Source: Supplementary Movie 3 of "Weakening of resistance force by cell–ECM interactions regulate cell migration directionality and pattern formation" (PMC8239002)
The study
The authors culture normal human bronchial epithelial (NHBE) cells in patterned groups and use microfabrication, optical tweezers and mathematical models to study how the cells and the surrounding extracellular matrix, including the adhesion protein fibronectin (FN), affect each other during collective migration.

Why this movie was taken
It is the control for movies in which cells are seeded inside an area of the dish coated with FN. Here the PDMS membrane (a thin silicone sheet used as a stencil) was not soaked in FN. It was placed on the dish, the position of its edge was marked under the dish, and it was removed. Phase contrast, single panel, no fluorescent marker. The red dashed line and arrow in the opening frame label the former membrane edge ("Ex-boundary of PDMS membrane w/o FN"). The printed clock runs from 0:00 to 26:25, read as hours:minutes; the methods give one image every 5 min for live imaging. Scale bar 100 µm. The text does not say whether a gel covers the cells here.

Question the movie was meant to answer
How does a patterned group of cells behave around the former membrane edge when no FN has been patterned?

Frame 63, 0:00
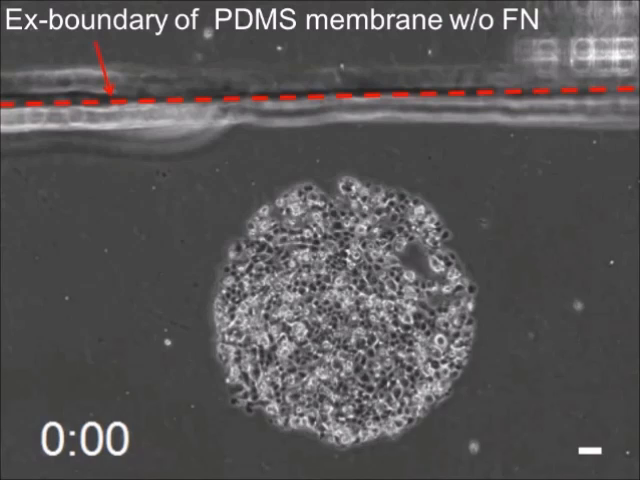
Bronchial epithelial cells, which in the airway form a sheet lining the lumen, sit here as a confined island about 1.2 mm across. Such cells hold each other through cadherin junctions and grip matrix through integrins. When an epithelial edge becomes free, border cells typically extend lamellipodia and pull followers along, while the cells also secrete and assemble their own fibronectin. The experiment asks whether a former membrane edge, with no fibronectin laid down, affects this migration. If the cells cross it freely, then any response at a real FN boundary can be credited to the protein rather than to a trace left by the silicone.

At the start, the island is still close to the circle in which it was patterned, its nearest margin roughly 350 µm from the marked line, with the surrounding dish essentially bare of cells. The cells are small and tightly packed, and many rounded, phase-bright ones probably are loosely attached, dying or lying on top of others. A cell-free gap near one margin shows that the layer is not fully confluent. No broad lamellipodia or leader cells protrude yet, so outward migration has barely begun. The bands along the line are probably the out-of-focus mark under the dish, not a cellular or matrix structure.

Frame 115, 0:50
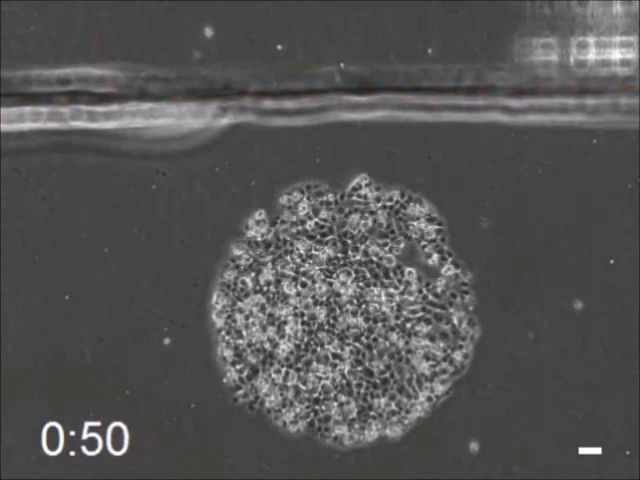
The epithelium is reorganizing inside its original footprint before it spreads outward in earnest. In these 50 minutes the cells rearrange across the island and more of them show clear polygonal outlines, which suggests they are settling against the dish and tightening contacts with neighbours; focus could contribute to the sharper outlines.

The poorly covered region beside the internal gap has filled with cells, many elongated, and the gap itself has narrowed to a slanting slit. Cells bordering free space probably crawl into it using Rac-driven, Arp2/3-branched actin protrusion and new integrin adhesions, while crowding behind them may help. Contraction of an actomyosin ring could also narrow a gap, but phase contrast cannot show one.

The outer margin has advanced only about one cell width on the side nearest this gap, and less elsewhere. No leader fingers are evident, and the cells remain far from the former membrane edge, so the control question is still untested.

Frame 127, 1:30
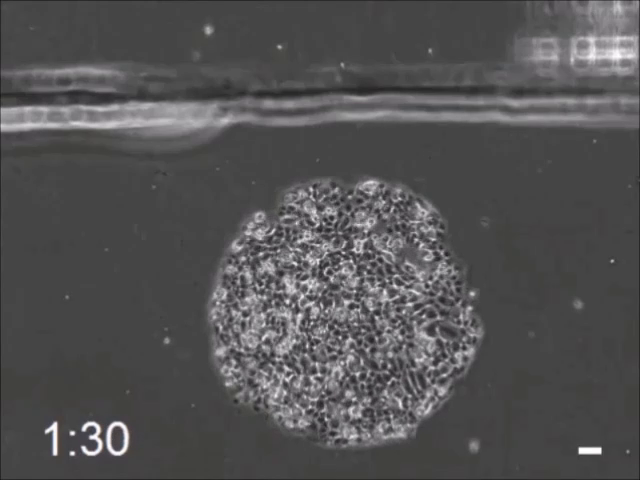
The bronchial cells are still consolidating into a sheet, with spreading and rearrangement outpacing outward travel. Fewer rounded, phase-bright cells obscure the layer, and more cells show dark bodies with distinct borders, which suggests that some have flattened or inserted among neighbours; cell loss could contribute. The slanting gap has shortened further but remains open, while a small, smooth patch has appeared beside it, either bare substrate or a very thin, spread cell.

On the side where the margin advanced earlier, one or a few cells have become large and elongated, and a nearby group lies stretched side by side. Traction from cells toward the margin, passed through cadherin junctions, probably stretches them, although neighbours could also align by crowding.

The margin is smoother because the bump facing the marked line has flattened into it. Net advance is only about 15–20 µm at the flanks and nearly nil toward the line, so the cells have shown no response to the former membrane edge, which they have not reached.

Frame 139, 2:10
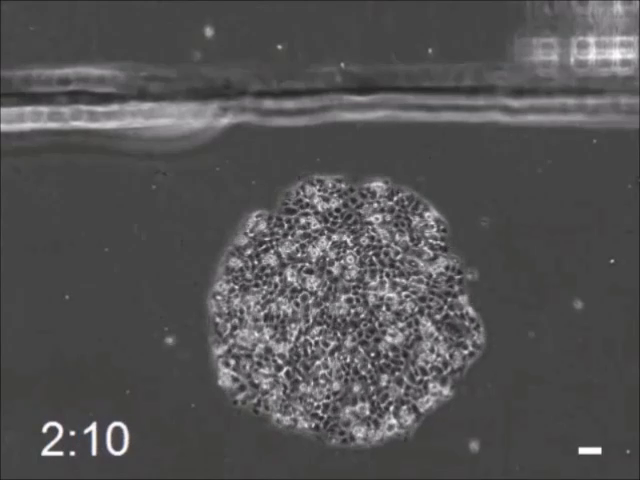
The bronchial cells have now all but closed the sheet's last obvious internal opening, while the island's outer size hardly changes. The slit shrinks steadily, and by 2:10 only a thin, smooth lens remains of it, at most a few hundred square micrometres, which could already be a very flat cell. Closure without a matching inward retreat of the outer margin fits cells spreading or crawling into the space, although the frames cannot exclude some purse-string contraction.

The large cell near the flank has become less distinct, and the aligned cells near it have shortened into compact polygons. Their stretch was therefore temporary, which weakens the idea of sustained pulling by the margin; stresses may even out as neighbours rearrange and junctions remodel.

The tissue itself is already flowing: cells in the half nearer the marked line move about 30 µm toward it, roughly twice as far as cells at the back, so the sheet stretches slightly along that direction. Border cells have partly filled a notch on that side, but the margin there advances at most about 15 µm. With no leader fingers and more than 300 µm still to cross, the cells have yet to test the former membrane edge.

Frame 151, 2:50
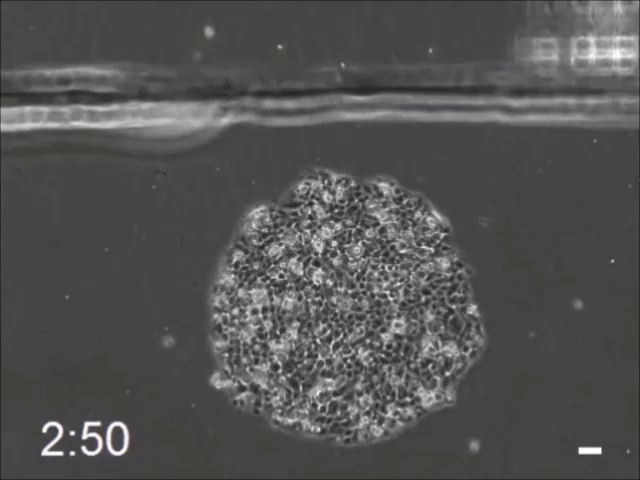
The bronchial cells are now pushing their margin outward in small, uneven lobes. The fastest lobe, facing the marked line, gains about 25 µm in 40 minutes, a smaller lobe beside it advances too, and a few cells bulge from the opposite flank's lower corner. On the other flank, border cells largely fill a shallow notch. The far margin hardly moves, so spreading is uneven around the island.

Cells inside move as well: one bright, ring-like cell in the half nearer the line drifts about 45 µm, mostly toward it, and nearby bright clusters seem to shift similarly. Part of the sheet is probably flowing behind its margin, through traction passed across cadherin junctions or relief of crowding, although a loosely attached cell could move on its own.

The lobes remain short and broad, without evident leader fingers. With roughly 300 µm still separating these cells from the former membrane edge, the bias toward it cannot yet be called a response; uneven starting density or shape could produce it.

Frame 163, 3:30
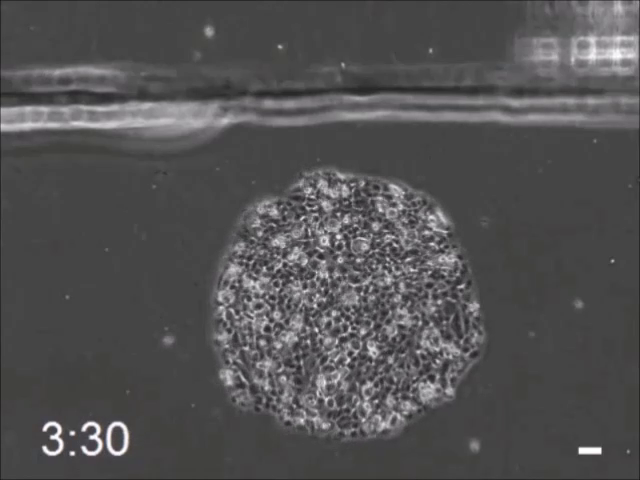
The bronchial sheet now flows as a nearly coherent body while its leading margin stands still. Cells from front to rear move about 30 µm toward the marked line and about 20 µm toward the flank where the gap was, yet the leading lobe gains almost nothing, so tissue is pressing up behind a margin that has not yet yielded. The notch between the two lobes facing the line fills in as it does so. The bias toward the line is therefore sustained inside the tissue even though the margin hides it; with hundreds of micrometres still to go, an asymmetry in adhesion or crowding is a likelier cause than the former membrane edge.

Behind the flow, the sheet gives up ground. The bulge at the opposite flank's lower corner folds inward, most clearly between 3:10 and 3:15, and the nearby margin and far side draw in by about 15–25 µm. That bulge was a temporary protrusion, not the start of a leader finger. Traction toward the line passed through cadherin junctions, or contractile tension outweighing weak adhesion at the back, could pull the rear along; phase contrast shows neither.

On that trailing flank, groups of cells elongate side by side, consistent with local stretching or shear, without a matching margin advance. The former membrane edge remains untested.

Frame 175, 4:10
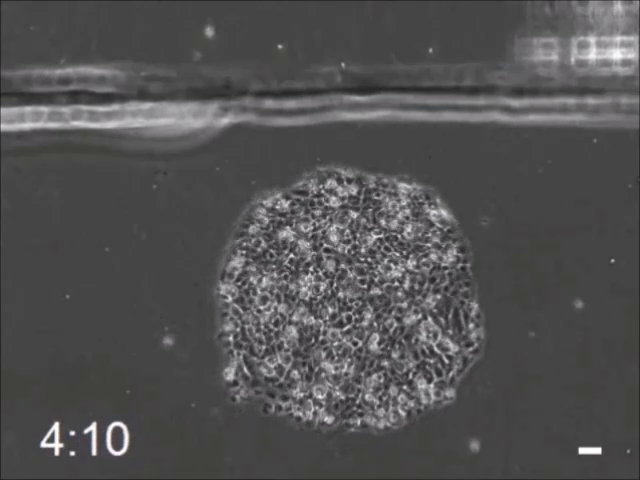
The bronchial sheet keeps flowing toward the marked line and the gap-side flank, and now shortens as it goes because its rear moves faster than its front. Cells throughout the interior shift by roughly 35–40 µm obliquely, with those on the trailing side moving furthest, so the tissue compresses by a few percent. The far margin draws in by about 30 µm and becomes straighter, leaving small dark cells projecting near the lower corner that folded in earlier. The retreat is therefore mainly displacement of the tissue behind the edge. Cadherin-linked actomyosin tension exceeding integrin grip on bare substrate could add to this, as could rearrangement of single cells.

On the side facing the line, cells fill out the shoulders beside the former leading lobe, by up to about 30 µm, but its tip gains at most about 10 µm. Along one flank, the streaked cells nearer the line become compact again while elongated cells spread farther down it, suggesting strain shifts between neighbourhoods. The ring-like cell can no longer be followed confidently. With about 300 µm still open before the marked line and no leader fingers, the former membrane edge remains untested.

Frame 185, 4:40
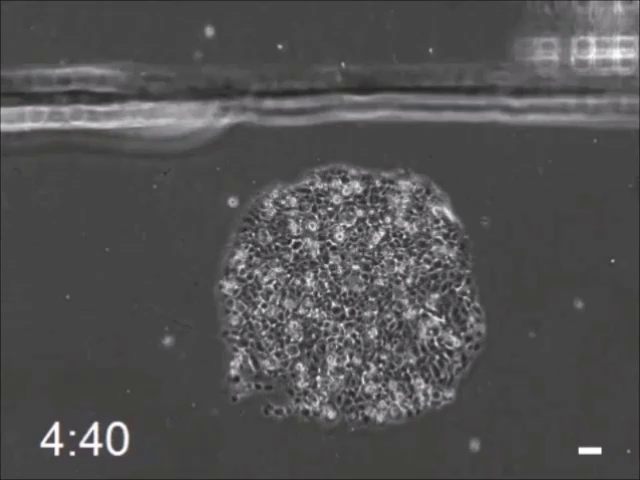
The bronchial sheet is tearing away from part of its own border at the corner that folded in earlier. Cells there draw back toward the interior, carried along as the whole sheet keeps moving toward the line and the opposite flank, while a row of small, dark cells stays almost in place. A smooth gap opens gradually between them, clear by about 4:25 and roughly 200 µm long by 4:40. The dark cells are therefore probably gripping the dish better than they are held by their neighbours, so the departing sheet separates the weaker cell–cell contacts. A very thin lamella could still span the smooth area, as phase contrast would barely show it.

The far margin retreats perhaps another 10–30 µm and the rear tissue moves faster than the front, so compression continues. The former leading lobe's tip gains at most about 10 µm, but the shoulder toward the flank opposite the tear pushes out by about 30 µm, the direction in which the tissue is flowing. A round, bright cell beside the margin appears abruptly at 4:15, so it probably settled from the medium rather than crawling out. The former membrane edge remains untested.

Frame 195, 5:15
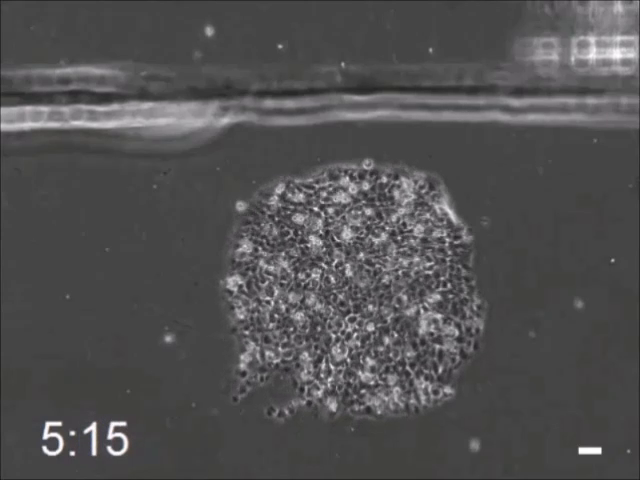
The bronchial sheet keeps contracting, and the tear at its corner widens into a deep bay. Cells lining it draw inward gradually, while two small groups of dark border cells stay nearly in place at its mouth, each still joined to the sheet at one end. A few dark cells that lay between them are now gathered toward the sheet. This supports the idea that cell–substrate grip is patchy and holds in places while neighbouring cell–cell contacts fail. Actomyosin tension passed through cadherin junctions is the probable driver, though it is not visible here.

Retreat now includes the flank beside the tear as well as the far margin, each by roughly 30–40 µm, and rear tissue moves about three times as far as tissue near the front, so the sheet shortens by about 3% in both directions. The opposite upper flank becomes indented next to a bright, drawn-out border streak, and cells just inside lie stretched toward that flank, consistent with tension between unevenly anchored points.

The side facing the line gains only about 10–25 µm, and a round cell now sits on its edge, perhaps loosely attached. The former membrane edge remains untested.

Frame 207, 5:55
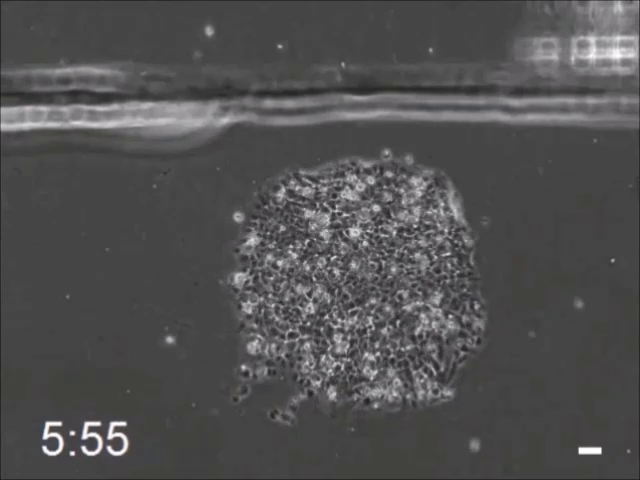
The bronchial sheet is still contracting, but its margin now gains ground toward the marked line while losing it behind, so the flow that has been carrying the interior becomes visible at the front. The far margin and the flank beside the tear draw in by roughly 20–40 µm, while the side facing the line gains about 20 µm. Interior cells move about 25 µm toward the line and as far away from the tear flank, faster at the rear than at the front, so the tissue still shortens as it travels.

At the tear, one anchored group of border cells is drawn into a thin chain as the sheet recedes, and the other is more nearly isolated. Their persistence supports patchy grip.

The indented upper flank fills out and its bright streak broadens and fades, so tension there has probably eased. Cells near the opposite lower corner lie stretched side by side instead, perhaps carrying the load. Two round cells now sit at the leading edge; the earlier one slid along and slightly outward, and both are probably loosely attached. The former membrane edge remains untested.

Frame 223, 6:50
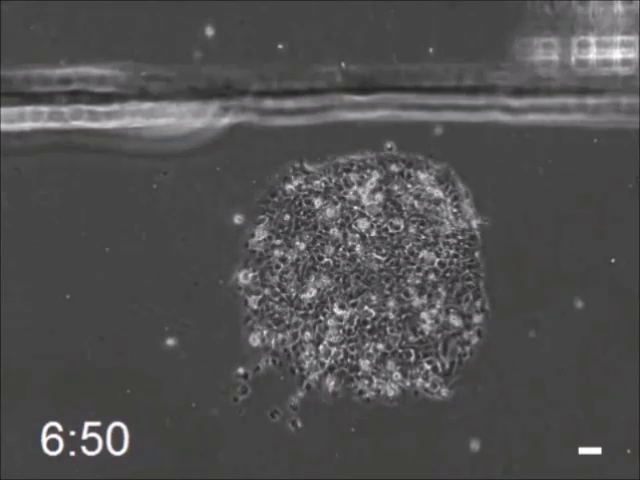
The bronchial sheet now travels as a whole toward the marked line and the flank opposite the tear with its front no longer holding back, so it shifts almost without shortening further. The line-facing margin and the upper part of that flank each advance by about 30–40 µm, while the far margin retreats by about 45 µm and the tear flank by 20–30 µm. A bright ring-like cell inside moves about 50 µm the same way, so the shift involves the sheet's depth. Protrusion at the advancing border may pull followers through cadherin junctions, helped by contraction and weakened grip behind.

The anchored cells at the tear hardly move, and the chain tethering one group breaks into separated cells, further supporting patchy adhesion. On the advancing flank the bright border streak fades as the border becomes convex, consistent with eased tension.

One round cell leaves the leading edge and travels about 180 µm, obliquely toward the line and the flank opposite the tear and fastest at first; it is probably drifting or rolling, so it does not test the former membrane edge. The sheet itself has not reached it.

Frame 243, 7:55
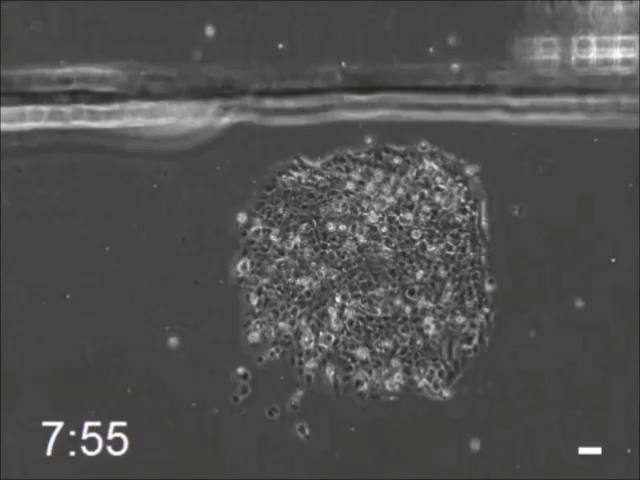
The bronchial sheet has switched from shifting as a body to spreading: its front still advances, but its rear has largely stopped retreating. The line-facing margin gains roughly 30 µm, and the shoulder between it and the flank opposite the tear pushes out about 50–60 µm, while the far margin and tear flank hold nearly still. Protrusion and adhesion at the front now probably outweigh contraction behind, perhaps because cells have begun assembling their own matrix, which phase contrast cannot show.

The interior looks less clumped, and more cells near its centre lie stretched from flank to flank, consistent with flattening under tension. A straight, bright streak has re-formed on the advancing flank, so the easing noted earlier was temporary.

One detached cell beyond the tear creeps about 40 µm away from the sheet, so it is probably motile. Round cells slide along the margins faster than the sheet moves, and others appear near or past the line; these are probably loose. The sheet is about 100 µm from the mark's near band, but still more than 200 µm short of the former membrane edge itself.

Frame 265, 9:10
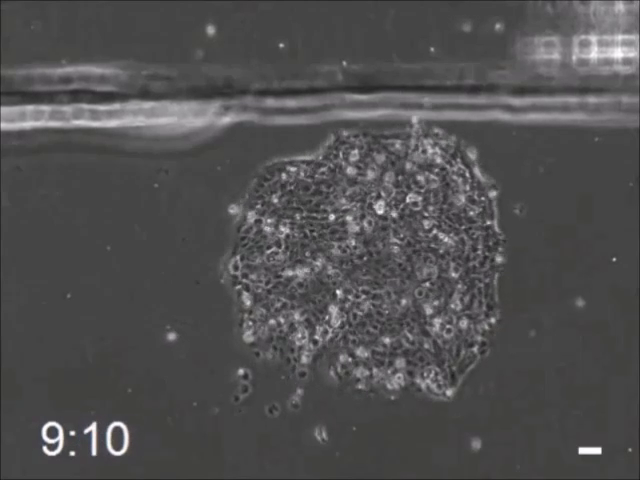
The bronchial sheet is now spreading on three sides, with its rear as a nearly fixed base. The line-facing margin advances about 60–70 µm, mainly as one broad lobe, and both flanks gain roughly 40 µm, so the tear flank reverses its earlier retreat. Bright cells in the front half drift 40–50 µm toward the line while one nearer the rear moves only slightly. This gradient means the tissue is stretching, rather than shifting as a body. Interior cells also look flatter and more distinct, so protrusion and traction at the border probably draw on spreading behind it.

Beside the lobe, the once-scalloped shoulder lags and becomes a smooth, concave edge, suggesting a border under tension, perhaps with an actin cable, though a thin lamella could look similar.

The anchored cells at the tear stay put, while the detached crawler moves about 75 µm sideways. A few probably loose round cells touch the line's near band; the sheet is within about 40 µm of that band, or about 160 µm of the edge itself, and shows no clear slowing.

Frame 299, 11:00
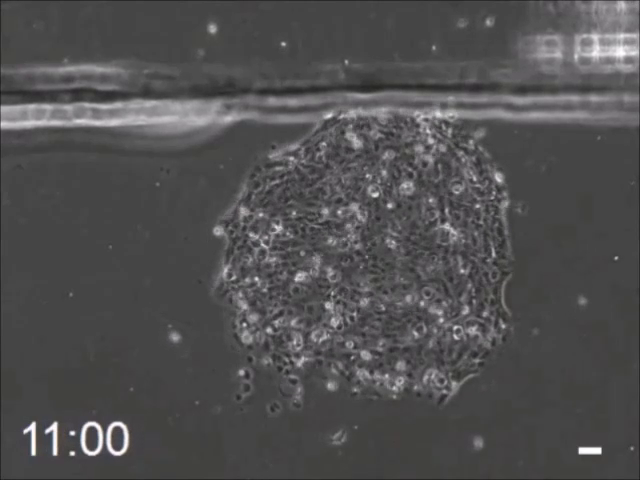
The bronchial sheet keeps spreading and its front has reached the near band of the marked line. The front gains about 80 µm, mostly before 10:25. Whether it then slows is unclear, because the band's glare hides thin protrusions, so crossing of the former membrane edge is not yet shown.

A bright cell in the front half drifts about 70 µm toward the line. By contrast, a ring-like cell deeper in shifts mainly toward the tear-opposite flank, and tissue in the rear half reverses its earlier drift, moving about 20 µm away from the line. Expansion is therefore now centred on the island's own middle. This supports stretching rather than whole-body displacement, with cells pulled toward whichever border is nearest. The upper part of the tear flank advances about 60 µm and the opposite flank about 35 µm.

The concave shoulder fills outward into a nearly straight diagonal, while a smooth, inward-curving arc forms on the flank opposite the tear from about 10:05. It probably spans two better-anchored points under tension.

The tear's bay partly refills, bringing the sheet back toward its anchored cells, so spreading now outweighs the contraction that opened it.

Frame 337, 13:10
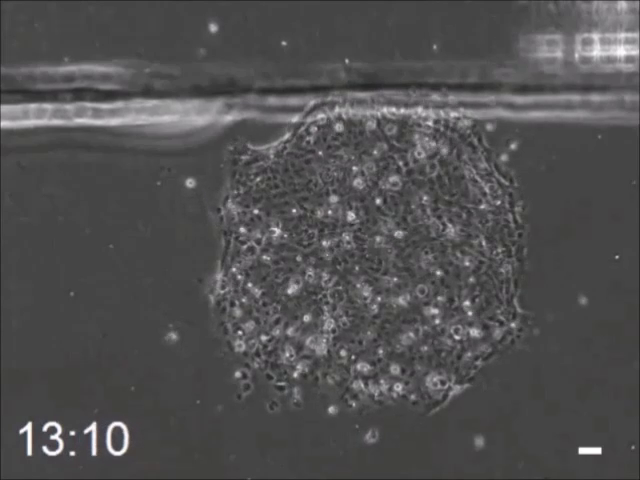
The bronchial sheet is spreading through the near band of the marked line. Cells are visible within the band along a broad front about 700 µm wide, having gained roughly 60–70 µm and come close to the labelled edge, just short of the mark's dark centre. Most of that gain is visible by about 11:40; afterwards the visible front widens sideways more than it advances. It may be pausing at the former membrane edge, or thin lamellae may be lost in the glare, so no barrier effect is established.

The fastest movement is at the shoulder on the tear side. From about 11:45 its cells push out into a corner, ultimately gaining about 100 µm or more, while the border between corner and front lobe lags as a smooth concave arc. A contractile actin cable could span these two points. Bright cells behind it drift about 55–75 µm, largely toward the corner, whereas a deeper ring-like cell moves only about 25 µm, again indicating stretching.

The opposite flank advances about 60 µm and its arc gives way to an irregular border, so spreading has overcome that local restraint. The rear now advances too, by about 40 µm, with tissue inside it flowing about 30 µm away from the line.

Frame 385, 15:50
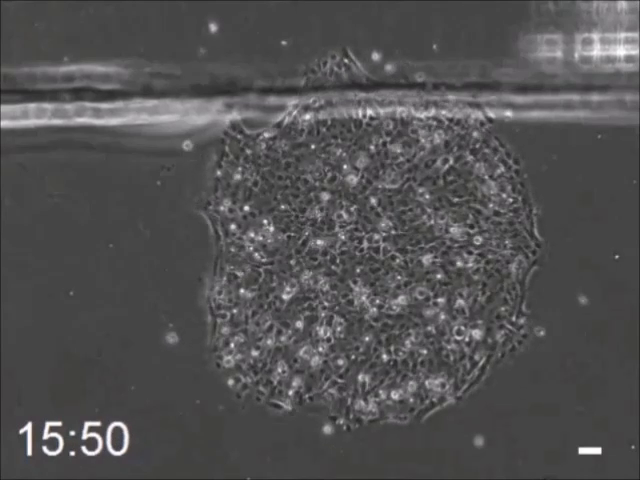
The bronchial sheet has now crossed the former membrane edge, answering much of the control question: the bare edge does not stop it. The first cells show beyond the mark's dark centre at about 13:40 and form a clear multicellular finger by 14:10–14:30, which then lengthens more slowly, its tip ending roughly 170–180 µm past the dark centre. The tip appears there faster than the sheet has been travelling, so thin protrusions were probably already advancing hidden in the glare. The finger stays broad-based, with elongated cells along one side, so tip cells probably pull cadherin-linked followers. Beside it the front is still within the band or hidden by glare, so crossing is local; unevenness probably reflects where protrusion first overcame border tension, though a patchy residue cannot be excluded.

Elsewhere spreading continues. The corner on the tear side gains about 90 µm, and both flanks advance up to 60–90 µm, with smooth arcs between jutting points that suggest border tension. The sheet rejoins its anchored cells and largely erases the tear, and the rear pushes outward by about 80 µm, so expansion is now roughly even around the island. Many central cells show clearer, stretched outlines, consistent with thinning as the area grows.

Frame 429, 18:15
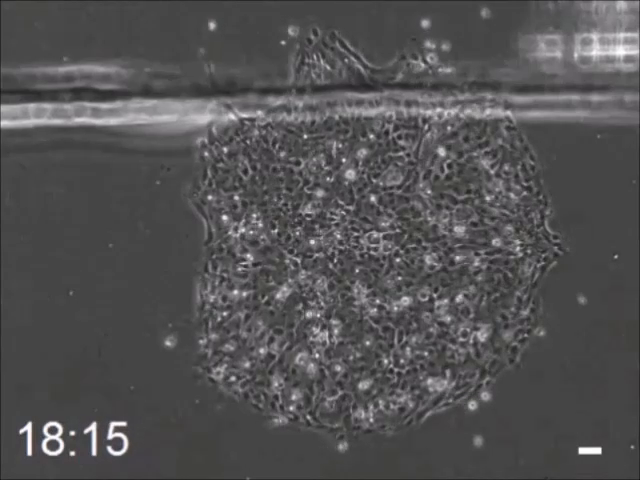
The bronchial sheet now crosses the former membrane edge in two places, strengthening the control result that bare plastic there is no lasting barrier. The first finger lengthens by about 80 µm, its tip ending roughly 260 µm past the mark's dark centre. Its cells are drawn out toward the tip, consistent with tip traction reaching followers through cadherin junctions. A second, shorter group emerges beside it, clear by about 17:00, though loose round cells obscure its tip. The smooth concave border linking the two is probably under tension.

Behind the second group, cells line up toward the line, and by 17:50 a smooth patch opens in the sheet, either a small tear or very thin cells. By 18:15 it has narrowed to a slit beside elongated cells, so the strain is being absorbed locally.

On the flank opposite the tear, the border sharpens into a point, gaining about 100 µm, with cells behind it stretched toward it. The tear flank gains about 60–70 µm, its arc near the line fills in, and the rear advances less.

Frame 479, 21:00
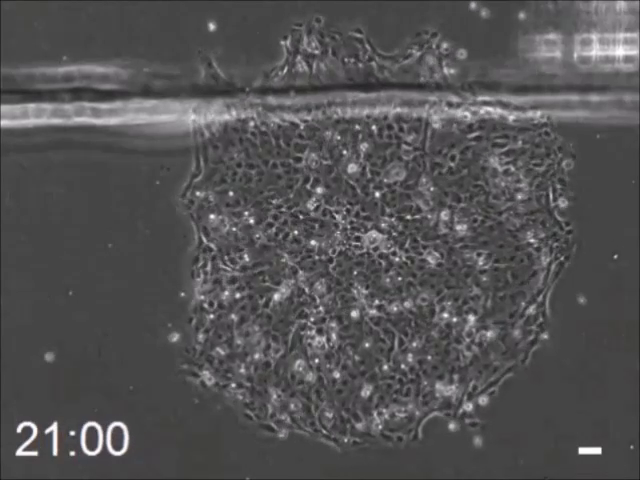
The bronchial sheet is broadening its crossing of the former membrane edge, which further supports the control result. A third, thin multicellular projection emerges from the tear-side corner by about 20:05 and reaches roughly 170 µm past the mark's dark centre. The second finger catches up by about 100 µm while the first gains only about 45 µm and widens at its base. The concave border between them also advances, so new leaders and lateral spreading now add more than one finger lengthening. The line may still make the advance uneven.

On the flank opposite the tear, the point gains only about 30 µm and blunts as the border above it pushes out 100 µm or more. Below it, elongated cells align along a smooth arc, consistent with border tension. Inside that flank, smooth, sparse patches appear, probably very thin cells, while a central ring-like cell hardly moves. Border traction is therefore probably stretching the sheet in opposing directions around its nearly stationary centre. The rear also advances by about 60 µm.

